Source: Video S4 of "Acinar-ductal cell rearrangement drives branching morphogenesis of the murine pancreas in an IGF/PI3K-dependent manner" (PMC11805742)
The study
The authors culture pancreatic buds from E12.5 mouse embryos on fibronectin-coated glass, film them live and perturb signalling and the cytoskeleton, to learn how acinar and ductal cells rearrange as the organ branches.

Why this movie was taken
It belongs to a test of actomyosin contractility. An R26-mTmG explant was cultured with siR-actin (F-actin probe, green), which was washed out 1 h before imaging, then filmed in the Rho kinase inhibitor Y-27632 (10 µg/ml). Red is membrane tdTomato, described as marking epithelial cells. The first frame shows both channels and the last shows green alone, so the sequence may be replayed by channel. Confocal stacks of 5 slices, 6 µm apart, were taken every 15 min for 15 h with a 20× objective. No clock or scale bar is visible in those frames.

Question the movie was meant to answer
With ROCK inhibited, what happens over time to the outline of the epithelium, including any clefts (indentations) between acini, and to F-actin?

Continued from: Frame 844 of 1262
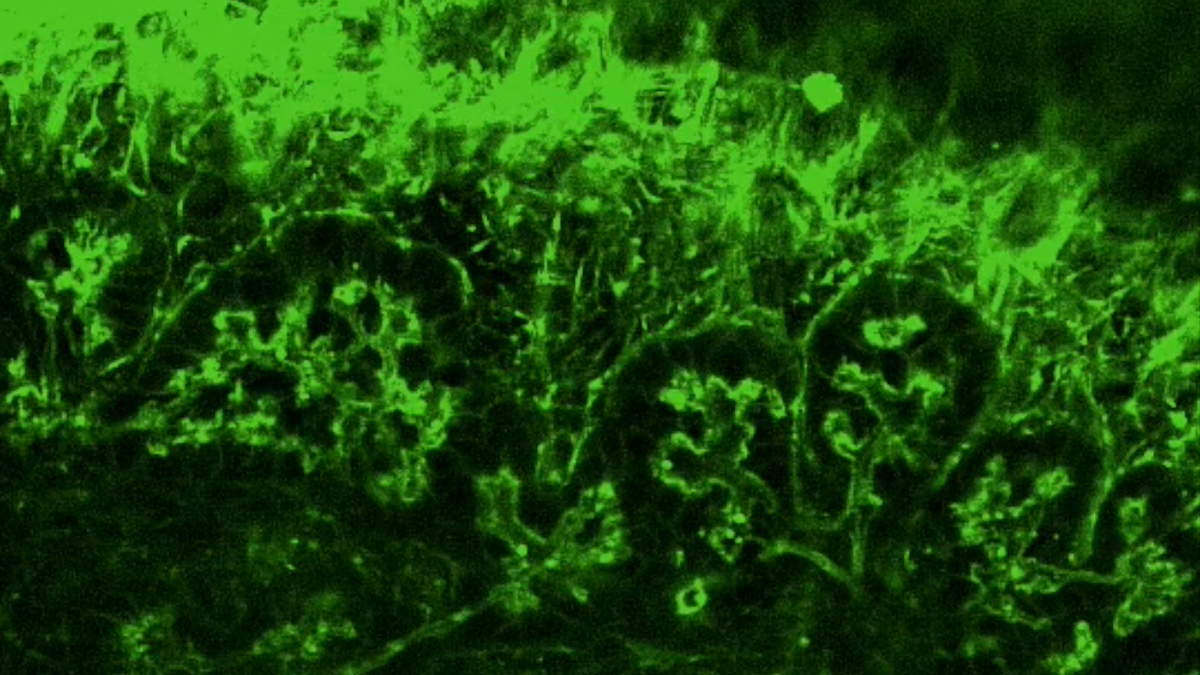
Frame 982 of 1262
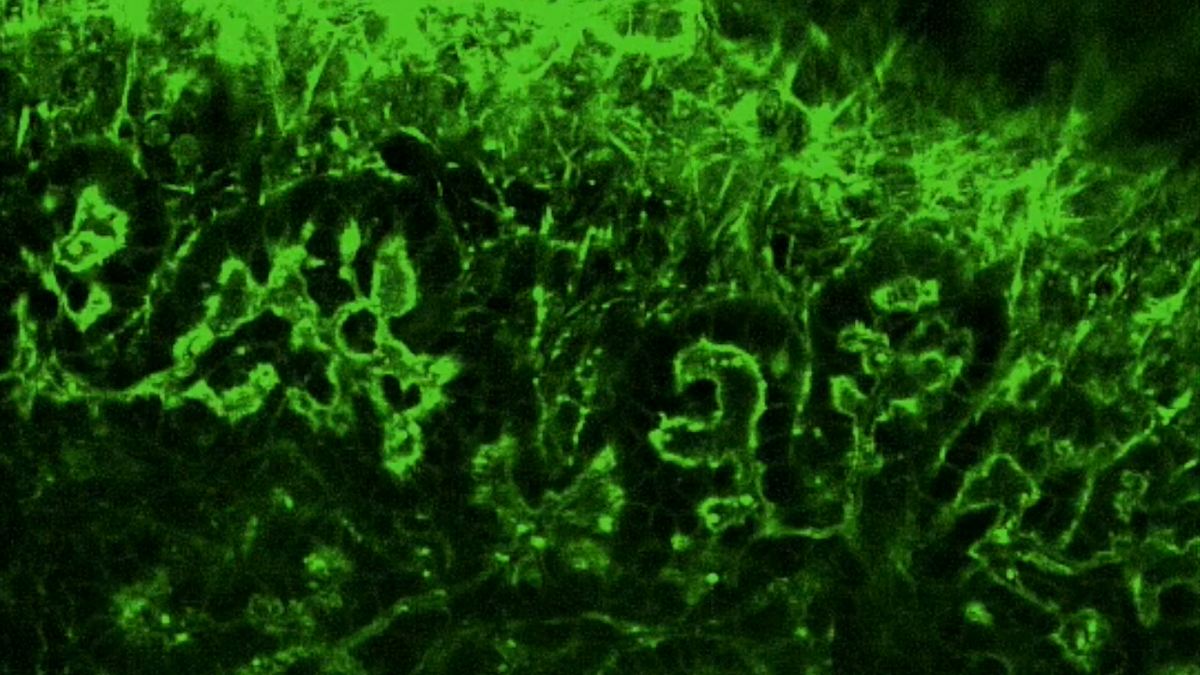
The acini refill their lumens gradually in some places and lose them quickly in others. At the stated 15 min per image, the left dome's winding channels pinch until about frame 890, then take roughly an hour to open into the C-shaped cavity. The broad acinus takes longer, joining beaded patches into smooth-walled channels mostly after 913, and the far-left acinus opens a pocket. On the far right, an angular lumen widens from about 867, then collapses between 959 and 982, within one or two images, just as its neighbour opens a polygonal cavity. F-actin-lined channels appear to run between the two, so fluid may be shifting locally. Gradual filling with faster drainage fits this interval, though moving tissue could contribute and neither flow nor secretion is measured.

The clefts persist, but basal F-actin over the broad acinus breaks from a continuous arc into beads after 913. Since the first pass later showed clearer basal F-actin, this is probably temporary remodelling or focal movement, not lasting cable loss. Mesenchymal bundles beside the acini keep separating.

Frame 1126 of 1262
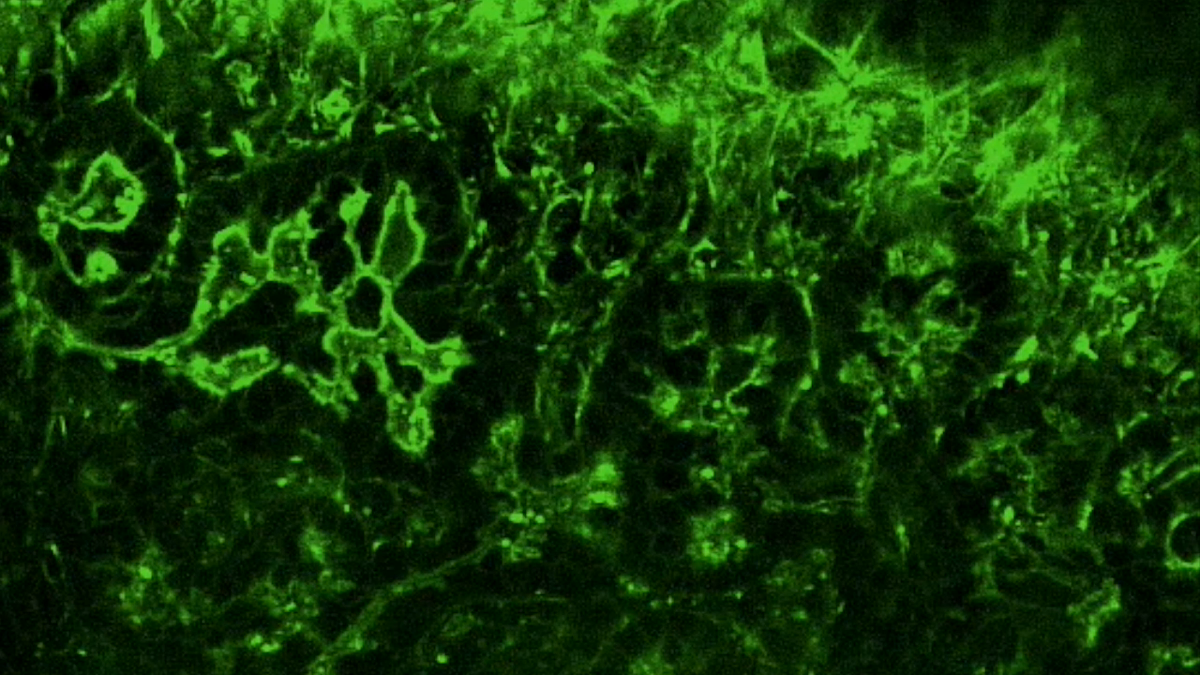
The acini sort into two groups: those around the domes lose their lumens while those on the left keep theirs. The left dome's C-shaped cavity holds to about frame 1006, then buckles by 1030 and crumples to a small closed pocket by 1054-1060. This takes three or four images, nearly an hour, so it empties about as slowly as it filled and much more slowly than in its first collapse. The far-right lumens fold in the same window, and the right dome's tip lumen fades only after about 1063. The broad acinus meanwhile keeps smooth-walled channels and its left pockets widen, so pressure is probably set locally. Some dark spaces between its channels may be epithelial bridges rather than lumen, so I may have overcounted openings.

The far-left acinus rounds up against the broad one. Their paired, beaded basal F-actin lines draw together into nearly one line by 1126, so the cleft tightens without disappearing. The left dome flattens at its top even as its basal F-actin sharpens, so its flattening need not reflect cable loss. Probably lost volume or mesenchymal crowding contributes, and ROCK inhibition may make that shape easier to deform.

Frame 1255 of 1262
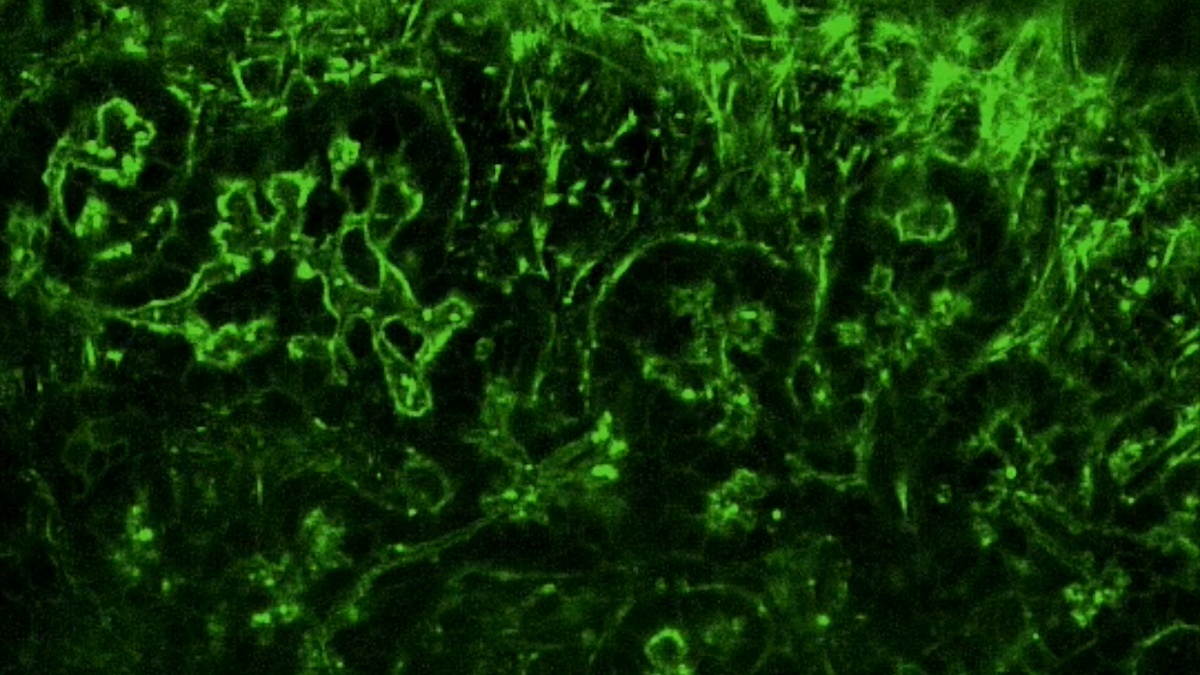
The left dome reopens its lumen once more and then rounds up. Its apical surfaces spread into a smooth-walled cavity, widest around frames 1162-1189, while its roof is still flat; the cavity then crumples by about 1207, with a partial pocket near 1228. Only during this later narrowing does the flat top give way to a smooth arc of basal F-actin, clearest by 1255. Dome shape and lumen size therefore do not change together, which weakens my suggestion that lost lumen volume flattened it; shifting mesenchyme or focal movement fits better.

The broad acinus holds its channels through about 1233, then its tallest pouch shrinks and its apical lining scallops by 1255. The dark islands enclosed by F-actin widen as the hazier channels narrow, supporting epithelial bridges rather than lumens. In the right dome's tip, a hazy patch sharpens into the apical ring seen in the first pass.

The inter-dome cleft and the V beside the broad acinus persist to the end. F-actin in the far-left cleft becomes patchy along its inner part, so shallowing there is uncertain. Mesenchymal bundles remain short and sparse near the acini. With ROCK inhibited, this outline is not clearly smoothed, but none of its acini has divided; in the study's DMSO film, a shallow notch deepens over a similar time and splits one acinus into two lobes.

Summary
The pancreatic epithelium here is a set of acini whose cells face branching lumens, with F-actin concentrated apically and a thinner basal layer against the mesenchyme. The title card labels the explant as treated with Rock inhibitor, 10 µg/ml. The movie shows one sequence of 39 images twice: both channels from frame 121, then siR-actin alone from 694. At the stated 15 min per image, each pass covers about 9.5 h, and 60 frames are about 1 h.

Both domes begin with open lumens, which collapse together within one image step, at about 0.5-0.75 h (157, 727). The left dome partly reopens, pinches, then opens a C-shaped cavity by about 4.5 h (382, 952). That cavity folds over nearly an hour, around 5.5-6.25 h (442-487), reopens at about 8 h (592, 1162) and crumples again. Other acini change on their own schedules. In the broad acinus, tdTomato shows cell-filled islands between the channels, so some "openings" I reported there were probably epithelial bridges.

The acini keep their domed form while the tissue shifts outward; deep tissue covers about 70% of that distance. Dense mesenchymal F-actin thins into short bundles near the acini, though brighter fibres remain further out.

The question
In this plane, clefts that already exist survive, but none forms or divides an acinus. The inter-dome cleft stays about as deep and lined with F-actin from start to end (121, 691, 844, 1255), and the notch beside the broad acinus narrows but survives. A shallow indentation on that acinus's flank loses its inward membrane line by about 250-290, leaving only a corner; the far-left cleft may also have shallowed. In the study's DMSO film, by contrast, a shallow F-actin-lined notch deepens steadily and splits one acinus; in its other ROCK-inhibitor film, a cleft between two acini opens out and the outline smooths. Together these fit a need for ROCK in cleft progression, as in salivary gland (PMC3836695), more than in holding deep clefts. With one explant per film, that is suggestive only.

F-actin remains apical, and basal F-actin fluctuates without lasting loss. Mesenchymal F-actin near the acini falls by roughly 50-60%, but it also falls by about half in DMSO, so this is not evidence of stress-fibre loss through ROCK.

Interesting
1. Lumens empty and refill repeatedly: the left dome first empties within about 15 min, later over nearly an hour, and its refills take about 45-60 min. Leakage is plausible, since the epithelium is permeable until about E15.5 (PMC12807866). Two acini followed in the DMSO film show no equally abrupt collapse, so softened, ROCK-inhibited walls may contribute. I am confident of the shape change, much less of its cause. Test: luminal dextran with faster volumetric imaging, with and without Y-27632.

2. The left dome has a flat roof while its lumen is reopened and becomes round as the lumen narrows (1162-1189, 1255). Dome shape may therefore depend on basal matrix, cell packing or surrounding mesenchyme more than luminal pressure. I am moderately sure, since this is one plane. Test: puncture lumens, or digest the basement membrane, and measure curvature in 3D.

3. Strongly tdTomato-positive strands sit at persistent cleft bases, and some show a hollow ring (121, 517, 691). Vessels, stroma or ductal cells gathered under the cleft may anchor it; in the DMSO film a bright patch also appears at the tip of the deepening cleft. The association is clear; identity and function are guesses. Test: PECAM1, PDGFR and a ductal keratin, then laser ablation of the strands.

